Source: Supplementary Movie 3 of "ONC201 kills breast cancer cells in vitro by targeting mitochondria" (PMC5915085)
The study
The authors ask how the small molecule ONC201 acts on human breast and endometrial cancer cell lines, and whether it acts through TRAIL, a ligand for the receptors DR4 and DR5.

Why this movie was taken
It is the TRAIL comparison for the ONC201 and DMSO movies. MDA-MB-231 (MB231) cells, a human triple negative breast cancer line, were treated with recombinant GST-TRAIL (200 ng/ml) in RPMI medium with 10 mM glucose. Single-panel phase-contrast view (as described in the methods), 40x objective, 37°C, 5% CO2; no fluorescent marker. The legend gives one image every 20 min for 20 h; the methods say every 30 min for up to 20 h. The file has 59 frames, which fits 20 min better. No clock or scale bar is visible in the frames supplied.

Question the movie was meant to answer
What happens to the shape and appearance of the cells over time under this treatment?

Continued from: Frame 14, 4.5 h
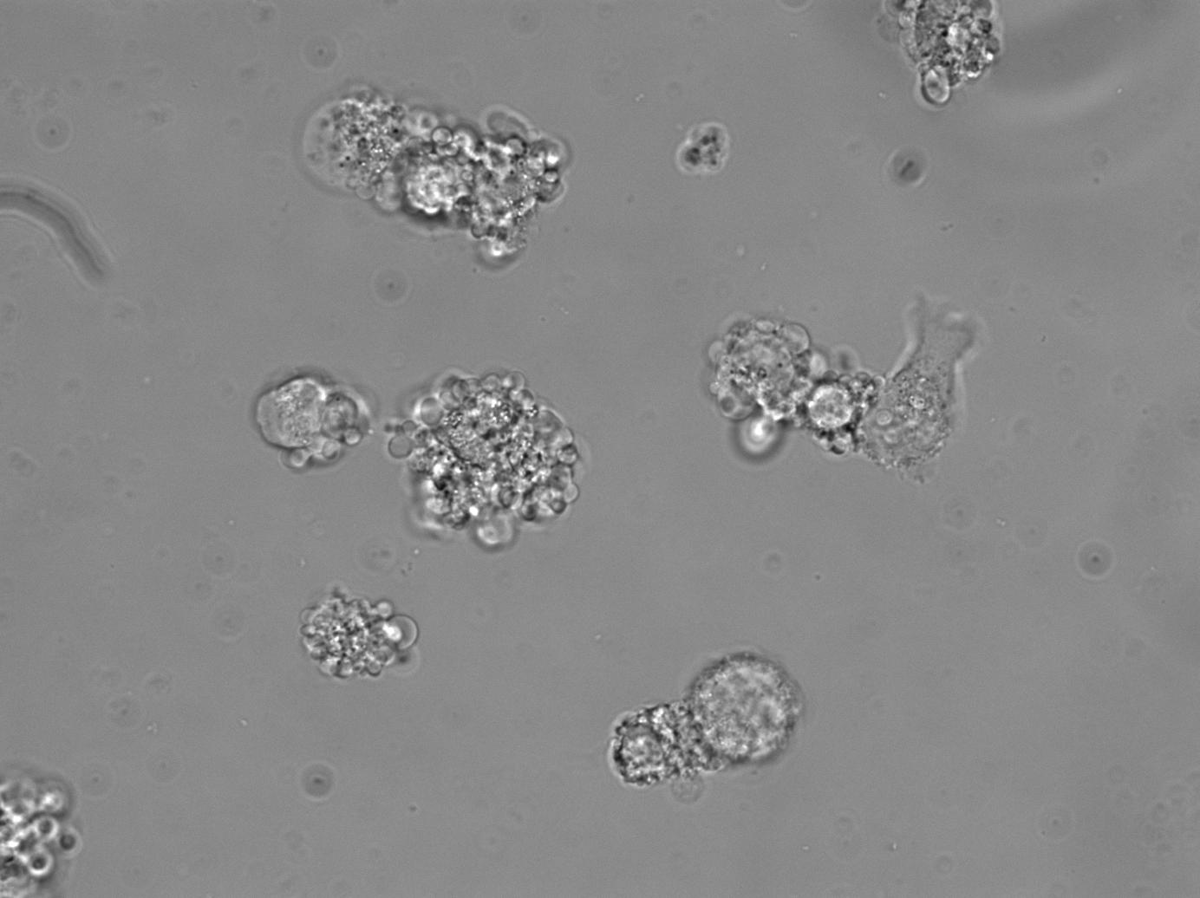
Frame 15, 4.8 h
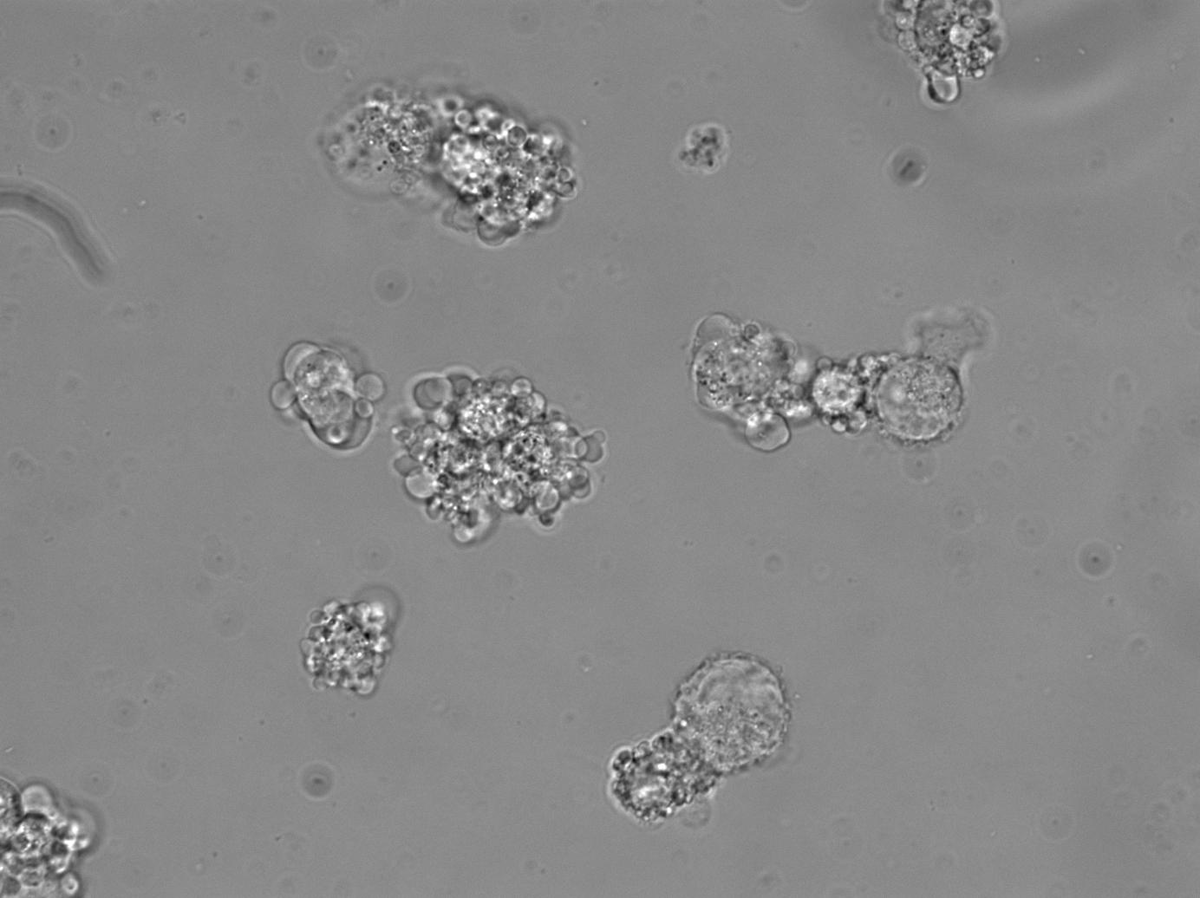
The last well-spread cell in the right-hand group has now lost its grip: within 20 minutes it has pulled its forked body into a sphere with a finely knobbly edge, leaving only a faint, thin sheet still attached on the side it had been extending. Contraction has probably outpaced adhesion release, as it did in its neighbours, so the polarity at 4.5 h was only a brief reprieve. It has no large blebs yet, so mitotic rounding remains possible; blebbing or respreading next would help decide.

The granular cell beside the lobed remains has replaced many small lobes with a few broad, clear ones, so its membrane is still remodelling. The solitary cell near the central mass has lost its smooth side and now blebs around most of its edge, suggesting that the cortical failure is no longer local. The central mass separates into clearer clumps with lobes splaying outward. In the bottom pair, the upper cell's edge is rougher, but it has not respread.

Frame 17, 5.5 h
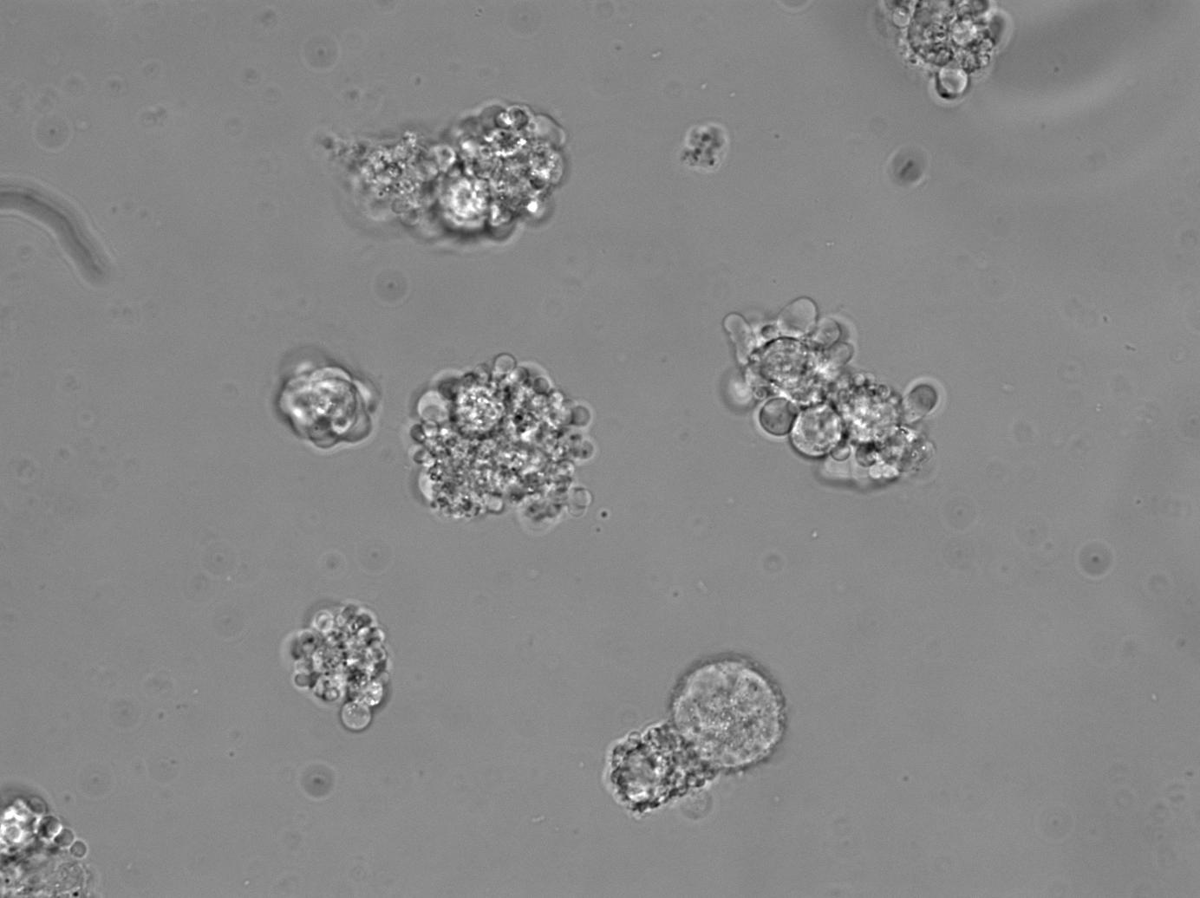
The last crawling cell in the right-hand group now blebs, which makes apoptosis more likely than the mitotic rounding I left open. By 5.2 h it had lost its faint sheet and become an oval with broad clear blebs, and by 5.5 h its outline is broken into lobes. The whole group has drawn into one tight cluster, probably because the cells still stick to each other and to debris after their hold on the substrate has failed. The granular cell in this group now bears several elongated clear blebs around a rounded body.

The solitary cell beside the central mass has gone further: it lost its large blebs by 5.2 h, then became a small, refractile knot of tight lobes. This fits apoptotic shrinkage through loss of ions and water, though partial lifting could also raise its refractility. The lower solitary cell carries a sphere filled with granules at 5.2 h, perhaps an apoptotic body in the making, but only a smaller one is left by 5.5 h. In the upper mass, the drifted-in cell at the far end has become pale and granular and tapers to a ragged tip that seems to hold it to the dish. In the bottom pair, the large sphere has smoothed its edge without respreading, so its fate remains unclear.

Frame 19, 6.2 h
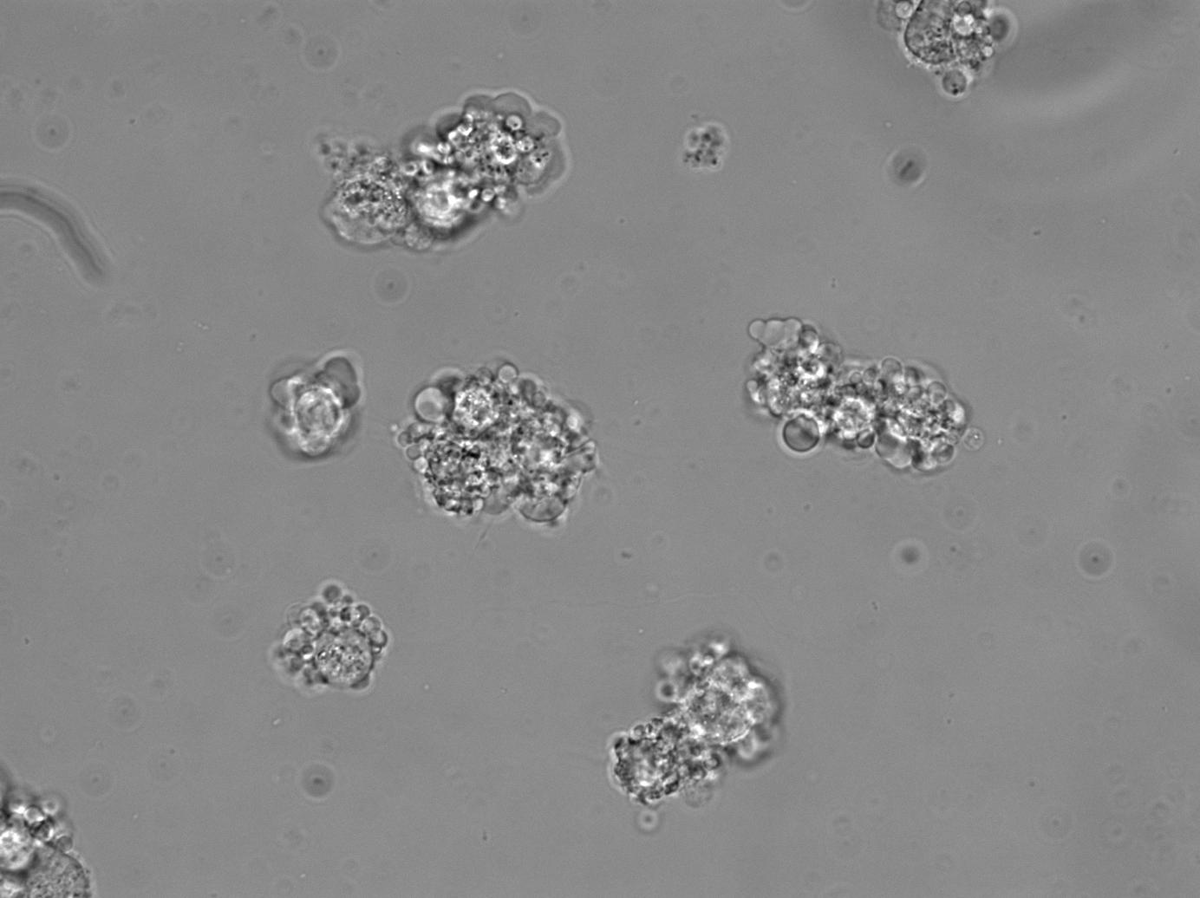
The large sphere of the bottom pair has at last resumed blebbing, which makes death its likely fate. At 5.9 h its edge turns angular and one huge clear bleb bulges from its lower side; by 6.2 h that bleb is gone and many smaller lobes surround the body. Such rapid bulging and retraction probably needs a contractile cortex and a largely sealed membrane, which argues against the membrane failure I considered at 4.1 h. Because it had already blebbed before its long smooth phase, a pause in apoptosis is likelier than a stalled mitosis, though neither is proven.

The solitary cell beside the central mass pushes out broad clear blebs again, so its tight knot at 5.5 h was not an end state. The granular cell in the right-hand group swaps its long blebs for small lobes and a clear cap. In the upper mass, broad clear lobes spread along the outer edge, while the granular cell at the far end pulls away from its ragged tip and rounds, leaving a small scrap stuck to the dish. Its adhesion there probably tore, leaving membrane behind. No cell visibly respreads.

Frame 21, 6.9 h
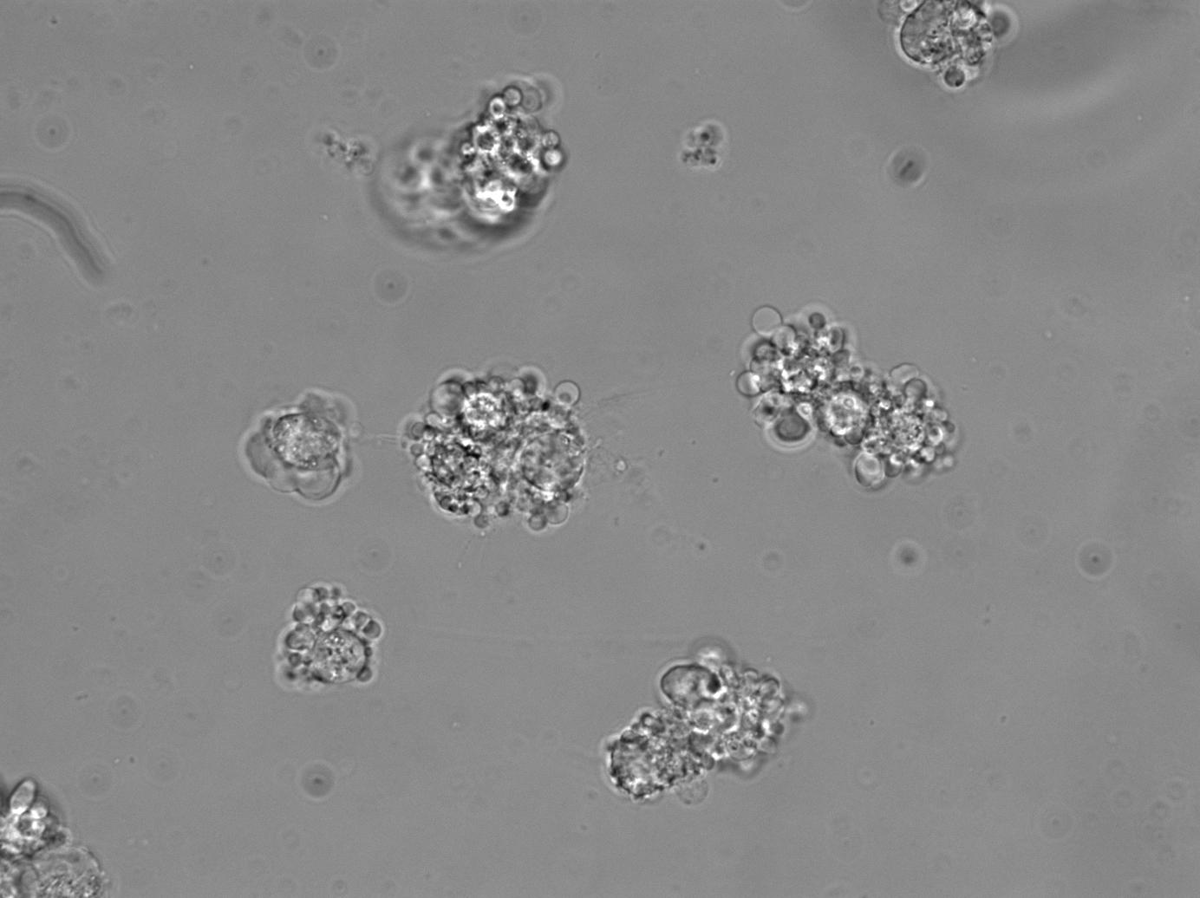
The dying cells are now losing their last hold on the substrate while their membranes keep remodelling. In the upper mass, the granular end still lies flat and in focus at 6.6 h, but by 6.9 h it has swung up out of the focal plane while the other end stays sharp. Probably its remaining adhesions gave way and the mass pivoted on what was still attached. In the central mass, the cell on the far side from the solitary cell rounds up and leaves fine fibres and specks on the substrate, probably retraction fibres and membrane torn from old adhesions.

The solitary cell shifts its broad clear lobes from its upper side to the opposite side, by new blebbing or by rolling. A thin strand links it to the central mass, perhaps a retraction fibre.

In the bottom pair, the upper cell inflates a huge bleb again, so its cortex still fails and recovers locally. The lower solitary cell changes little, with its blebs gathered toward one side. No cell respreads.

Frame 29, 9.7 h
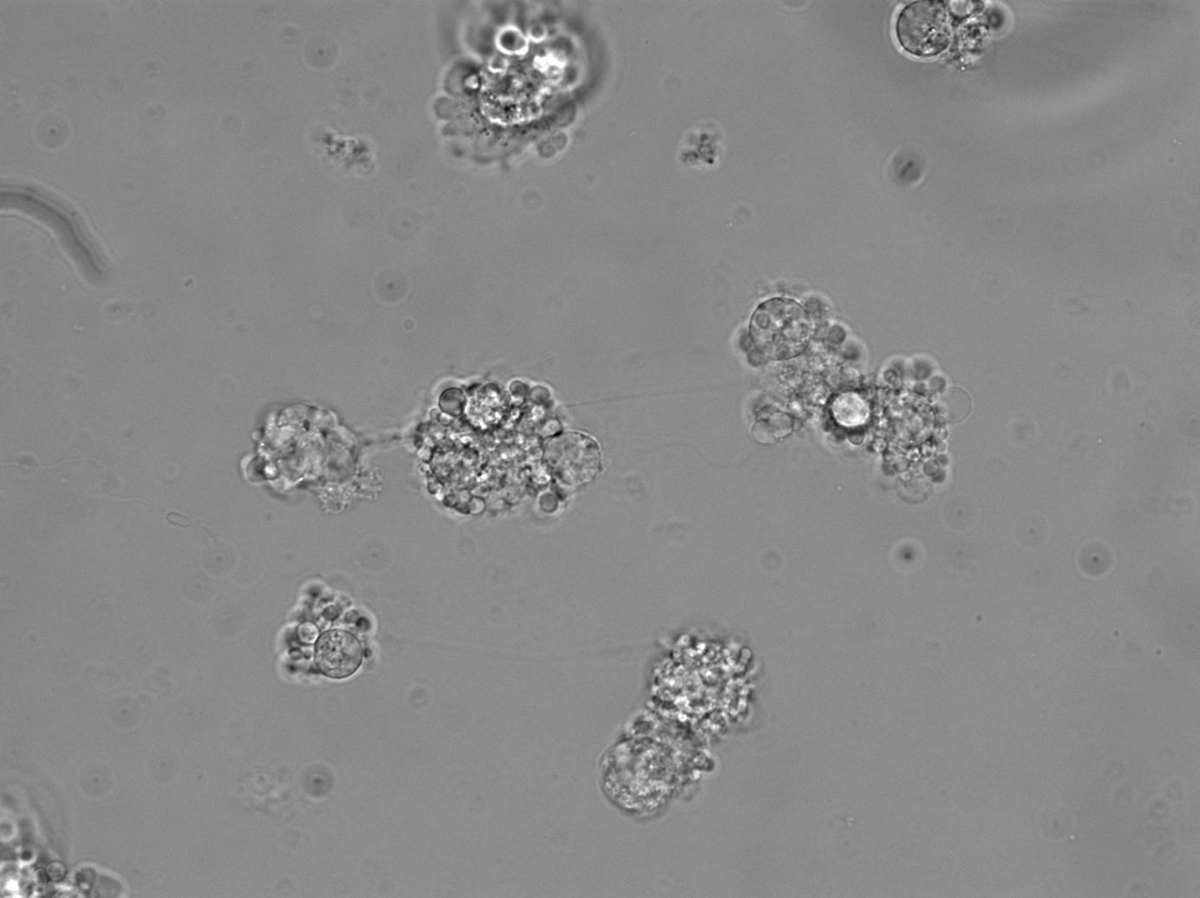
Several cells now seem to be passing from active blebbing to swelling and loss of density, probably secondary necrosis, the usual end of apoptosis in culture without phagocytes. In the right-hand group, the upper cell loses its refractile lobes by 7.9 h and becomes a pale, vacuolated sphere; a dense round body beside it stays dark until 9.0 h and is pale and granular by 9.3 h, as if its membrane had leaked within one 20-minute step. The central mass slowly balloons a pale sphere at its far side, the knobbly lower cell of the bottom pair fills out into a smoother body, and the lower solitary cell, its lobes almost fixed since 7.2 h, reveals a smooth round body. ATP depletion would explain both failed volume control and stalled blebs, but only a dye could prove permeability.

Other cells still have contractile cortices. The cell beside the central mass throws broad lobes outward until 8.6 h, then draws in, leaving a granular patch. The bottom pair's upper cell extends a giant bleb at 7.2 h, retracts it, and settles into small knobs. The upper mass keeps swinging and shifting, so its anchorage is weak.

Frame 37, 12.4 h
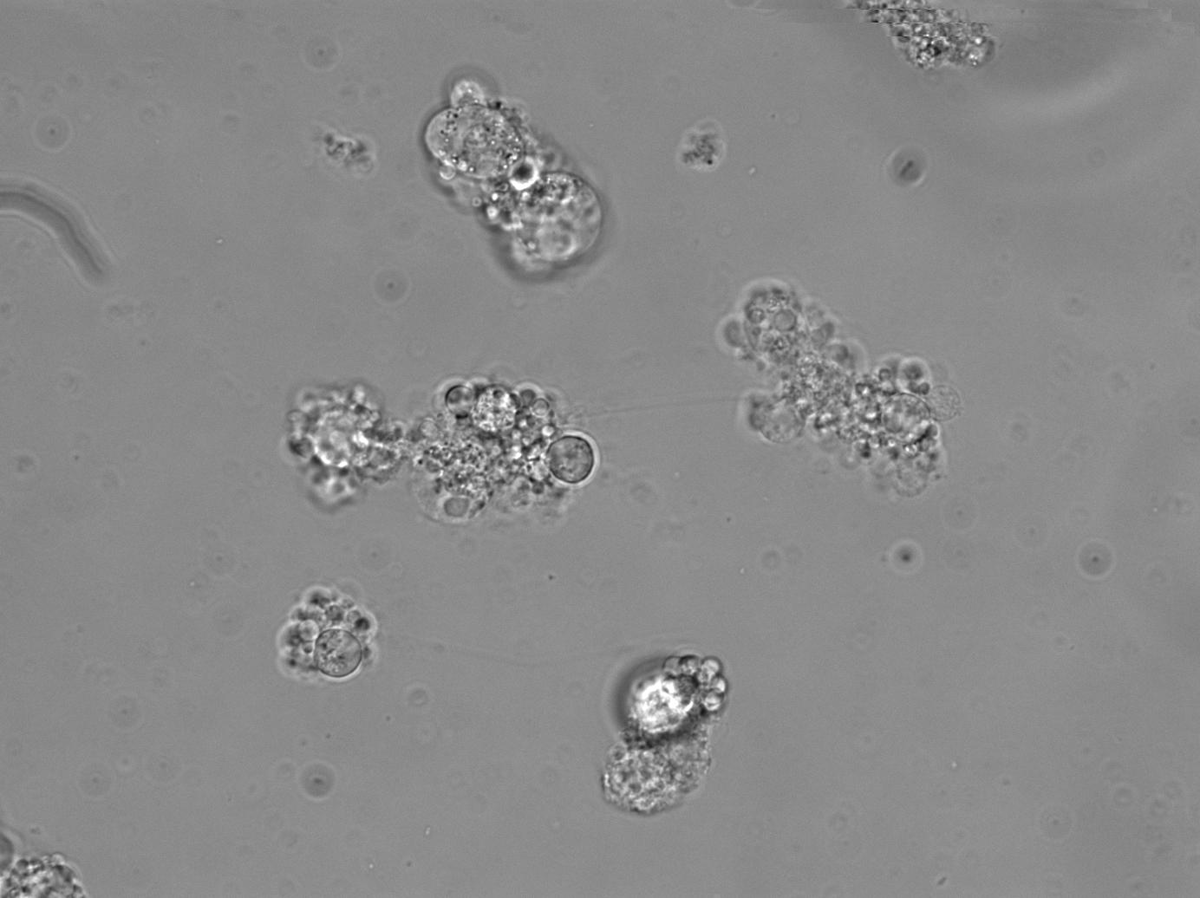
Secondary necrosis now probably dominates, with cells losing density in separate abrupt steps. Between 10.0 and 10.7 h the lower part of the central mass inflates a huge, thin-walled, almost empty bubble and its refractile lobes give way to flat granular material. The bubble then fades and shrinks by 12.4 h, as expected if water enters beneath a detached membrane that later leaks. Between 11.4 and 11.7 h the bright round body in the right-hand group loses its refractility, and in the same step the refractile cell at the upper edge, among the first to die, swaps a smooth rounded rim for coarse granules. The bottom pair's lower cell is granular by 12.1 h. The upper mass exchanges its lobes for two smooth, swollen spheres within the final 20 minutes.

The pale sphere on the central mass instead becomes smaller, denser and sharply outlined, so I was wrong to treat its earlier ballooning as likely terminal leakage. The bottom pair's upper cell draws into a bright body with its blebs clustered on one side, and the cell beside the central mass still changes lobes, so some contractility probably remains. The lower solitary cell is essentially fixed.

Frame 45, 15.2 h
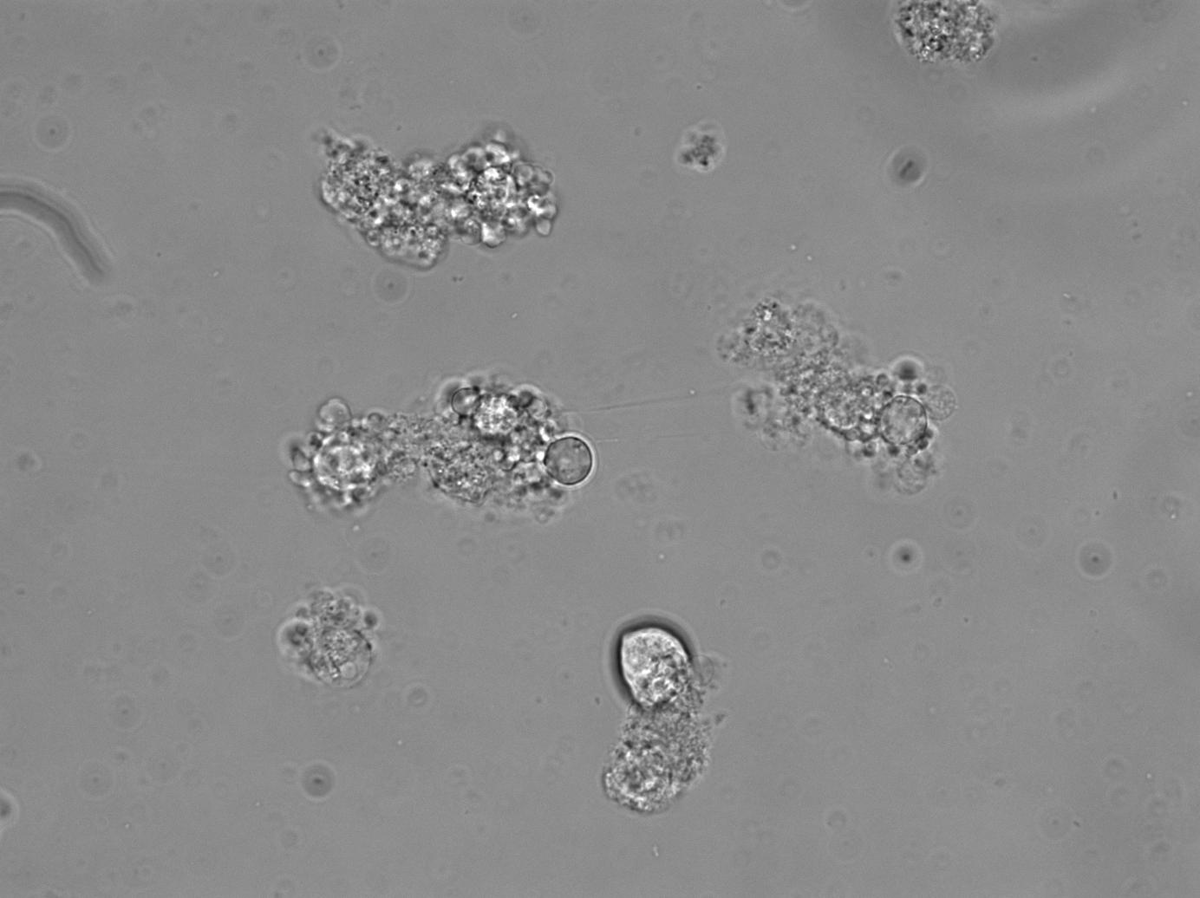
More cells now probably lose membrane integrity. In the right-hand group, the upper cell starts to swell at 12.8 h, is a thin-walled pale sphere at 13.1 and 13.4 h, and is granular wreckage by 13.8 h, the clearest swell-and-collapse sequence so far, as expected when osmotic swelling ends in rupture. The lower solitary cell goes more slowly: from about 13.8 h its lobes and round body fade into pale granules over roughly 40 minutes, so its apparent fixity was a delay before lysis.

The upper mass pivots by 12.8 h and loses both smooth spheres, so their swelling was not a stable end state. One end becomes flat and granular, while the other keeps rearranging clear lobes.

The bottom pair's upper cell merges its clustered blebs into one large bleb at 13.8 h, absorbs it by 14.1 h, then becomes a smooth, tapered body. Its cortex probably still contracts and its membrane still seals, but it does not respread. The cell beside the central mass also keeps changing lobes; the dense sphere there stays intact.

